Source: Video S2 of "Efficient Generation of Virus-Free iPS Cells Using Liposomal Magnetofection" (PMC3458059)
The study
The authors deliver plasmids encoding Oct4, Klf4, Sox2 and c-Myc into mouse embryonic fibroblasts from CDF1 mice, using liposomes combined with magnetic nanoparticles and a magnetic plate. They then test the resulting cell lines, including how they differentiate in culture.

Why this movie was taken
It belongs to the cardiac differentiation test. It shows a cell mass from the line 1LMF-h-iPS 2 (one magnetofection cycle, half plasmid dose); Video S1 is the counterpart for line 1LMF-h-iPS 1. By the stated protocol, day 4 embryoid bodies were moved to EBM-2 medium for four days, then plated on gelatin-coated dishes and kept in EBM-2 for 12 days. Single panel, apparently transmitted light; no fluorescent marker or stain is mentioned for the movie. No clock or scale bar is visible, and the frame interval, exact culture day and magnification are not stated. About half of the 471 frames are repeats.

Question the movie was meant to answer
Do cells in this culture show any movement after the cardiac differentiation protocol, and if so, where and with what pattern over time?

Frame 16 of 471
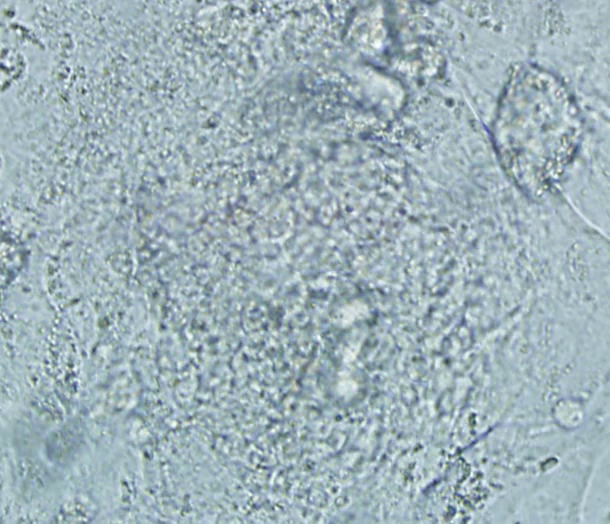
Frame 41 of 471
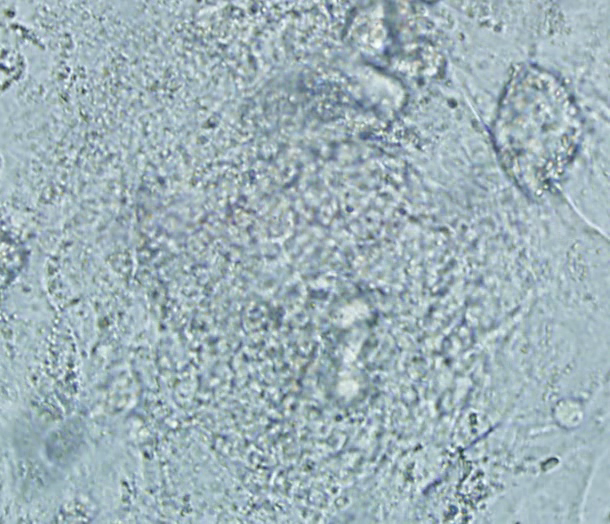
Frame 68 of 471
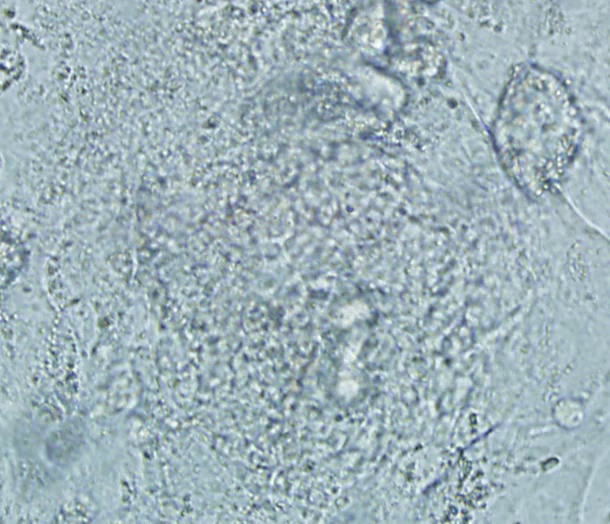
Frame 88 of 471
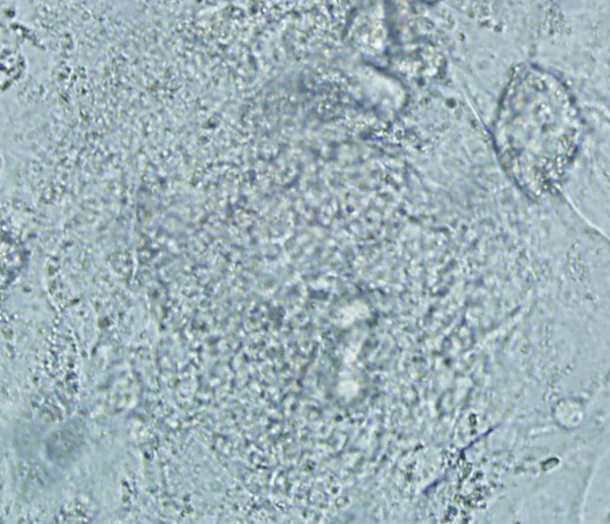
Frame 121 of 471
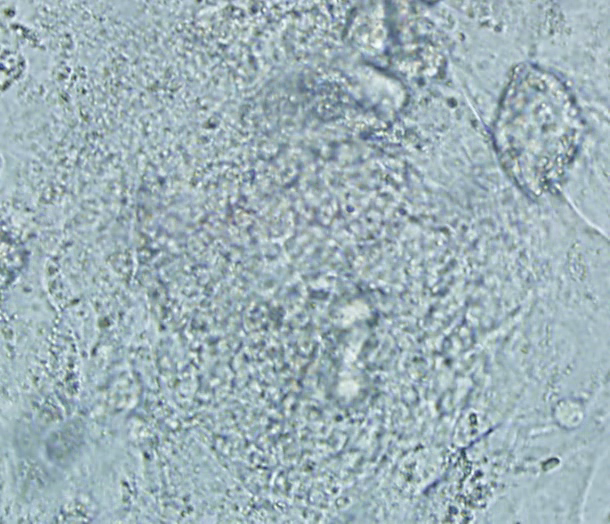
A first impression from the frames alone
The beat interval roughly doubles during one short recording, with a plateau before the longest pause. Seen: nine contractions at about frames 11, 49, 83, 125, 173, 230, 290, 348 and 421. The intervals are about 38, 34, 42, 48, 57, 60, 58 and 72 frames, and no tenth beat occurs by 469. The kymograph shows the same widening of the gaps. The lengthening is gradual, not in whole multiples, so regularly dropped beats from one fixed pacemaker fit poorly. Established: spontaneous pacing of immature cardiomyocytes is sensitive to temperature, pH and calcium handling. Inference: the trigger slows, perhaps because the dish cools or its gas changes on the stage. A pacemaker winding down after a disturbance is an alternative. The background asks about temporal pattern but does not mention this trend.

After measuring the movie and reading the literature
Heart-cell clump slows, but video may skip time
In one video of a beating clump of mouse heart-like cells the gaps between nine beats get longer, but three of the eight gaps contain sudden jumps that look like missing footage, so how much and how steadily the clump slowed cannot be told.

First, what cannot be tested: the true time between beats. Neither the file nor the paper gives timestamps, temperature or gas control.

One mass in one movie contracts as a unit, pulling inward, nine times. The eight gaps are 38, 34, 42, 48, 57, 60, 58 and 72 file frames. The first reader's numbers are right as frame counts, and no weaker beats hide in the quiet images.

Only every third frame is a new image. Loose debris offers a second clock. It moves about equally per new image early and late, so the camera did not gradually change speed. But at frames 37, 94 and 241, in three of eight gaps, one step holds the motion of about eight to ten normal steps. Artificially skipped images are read back correctly. The tissue's slow relaxation after a beat leaps at the same steps, and the picture as a whole does not shift. Missing footage is the best reading, at about 70%. Video S1 has similar jumps in both of its gaps.

Several results weaken that reading. The relaxation clock puts the lost time anywhere from three to ten images. One debris patch does not separate damaged from undamaged gaps, another patch gives smaller jumps, and the jumps in Video S1 are larger than its own relaxation predicts. The damaged gaps, uncorrected, also sit near the line through the others.

If the loss is restored at the debris clock's size, the rank correlation falls from 0.95 to about 0.67 and the rise from 1.8-fold to about 1.4-fold; only 16% of corrected draws keep a significant trend. The five gaps without a detected jump still lengthen in order, 34 to 72 (p=0.017, chosen after the fact). Some real slowing is therefore somewhat more likely than not. The plateau includes a damaged gap and is unsafe, and losses during a beat could not be detected.

The cause is untested. Cooling is plausible: human iPS cardiomyocytes slow strongly when cooled. Murine cultures also vary their rate over long scales. Nothing here separates these.

The paper says only that beating masses were confirmed; Figure 4 shows fixed staining and RT-PCR. Video S1, with three beats, cannot test the trend.

Conclusion: in this one recording the gaps lengthen in file frames. A gradual doubling is not established, the plateau is unsafe and the cause cannot be told. If slowing is real, it is a known kind of behaviour. Beat rates should not be read from these two files without timestamps.

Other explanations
(a) Smoothly changing capture rate: about 5%. Against: debris motion per capture near constant. For: contraction width in captures rises with the preceding gap (rho 0.90), though with 1-2 samples per beat, and real slowing would also give this.
(b) Jumps are codec refresh: about 15%. For: 241 shows a whole-field noise change like a key frame; debris_lr totals do not separate. Against: steps before jumps are not too small, and 'left' and 'blobUR' excess persists.
(c) Jumps are a physical nudge or local twitch: about 15%. For: S1 jumps exceed its relaxation tail. Against: field shift 0.06 px or less, motion along existing drift (corr 0.47, 0.72, 0.79), direction is relaxation, not contraction.
(d) Random beat-rate variability without trend: about 35%. For: only 16% of corrected draws keep a significant trend. Against: 5 clean gaps in order.
(e) Dropped beats of a fixed pacemaker: about 5%. Against: clean gaps are not whole multiples; no contractile step above 0.001 of a beat in quiet images. A beat inside lost time cannot be excluded.
(f) Cooling or CO2 loss as cause of any real slowing: possible, untested; no number given.

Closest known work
Nearest: PMC10098744 (opened in passages): human iPS cardiomyocytes slow when cooled (one group: 78 beats per 60 s at 36 °C, 62 at 32, 37 at 28, 29 at 24; arrest near 20 °C). Same: spontaneous rate falls severalfold. Differs: human cells, set temperatures, real clock, not a drift over nine beats.
PMC9541716 (opened in passages): fractal beat-rate variability in murine cardiomyocyte cultures; differs in cells and in electrode recording.
PMC6773847 (opened in passages): beat-rate variability of human ES/iPS cardiac clusters at 37 °C, citing mouse ES work; drug study.
PMC8178324 (abstract only): interval variability in mouse primary and hES clusters.
What is left as new: only this one mass's untimed interval series. No paper in six searches (14, 15, 21, 22, 25, 26) reports it.

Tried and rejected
Smooth capture-rate change. Small extra beats in quiet images: none above 0.001 of a beat per step; the same flow measure finds all nine beats. Field shift at the jumps: 0.06 px or less. Codec staleness: unlikely, not excluded. Contraction width as a clock: 1-2 samples per beat, not decisive. Two-clock agreement on skip size: failed to agree tightly (debris 7.5-9.9, relaxation 3-10). S1 relaxation extrapolation: came out against a simple skip. Skips inside or within about two captures of a beat: not detectable by these tests.

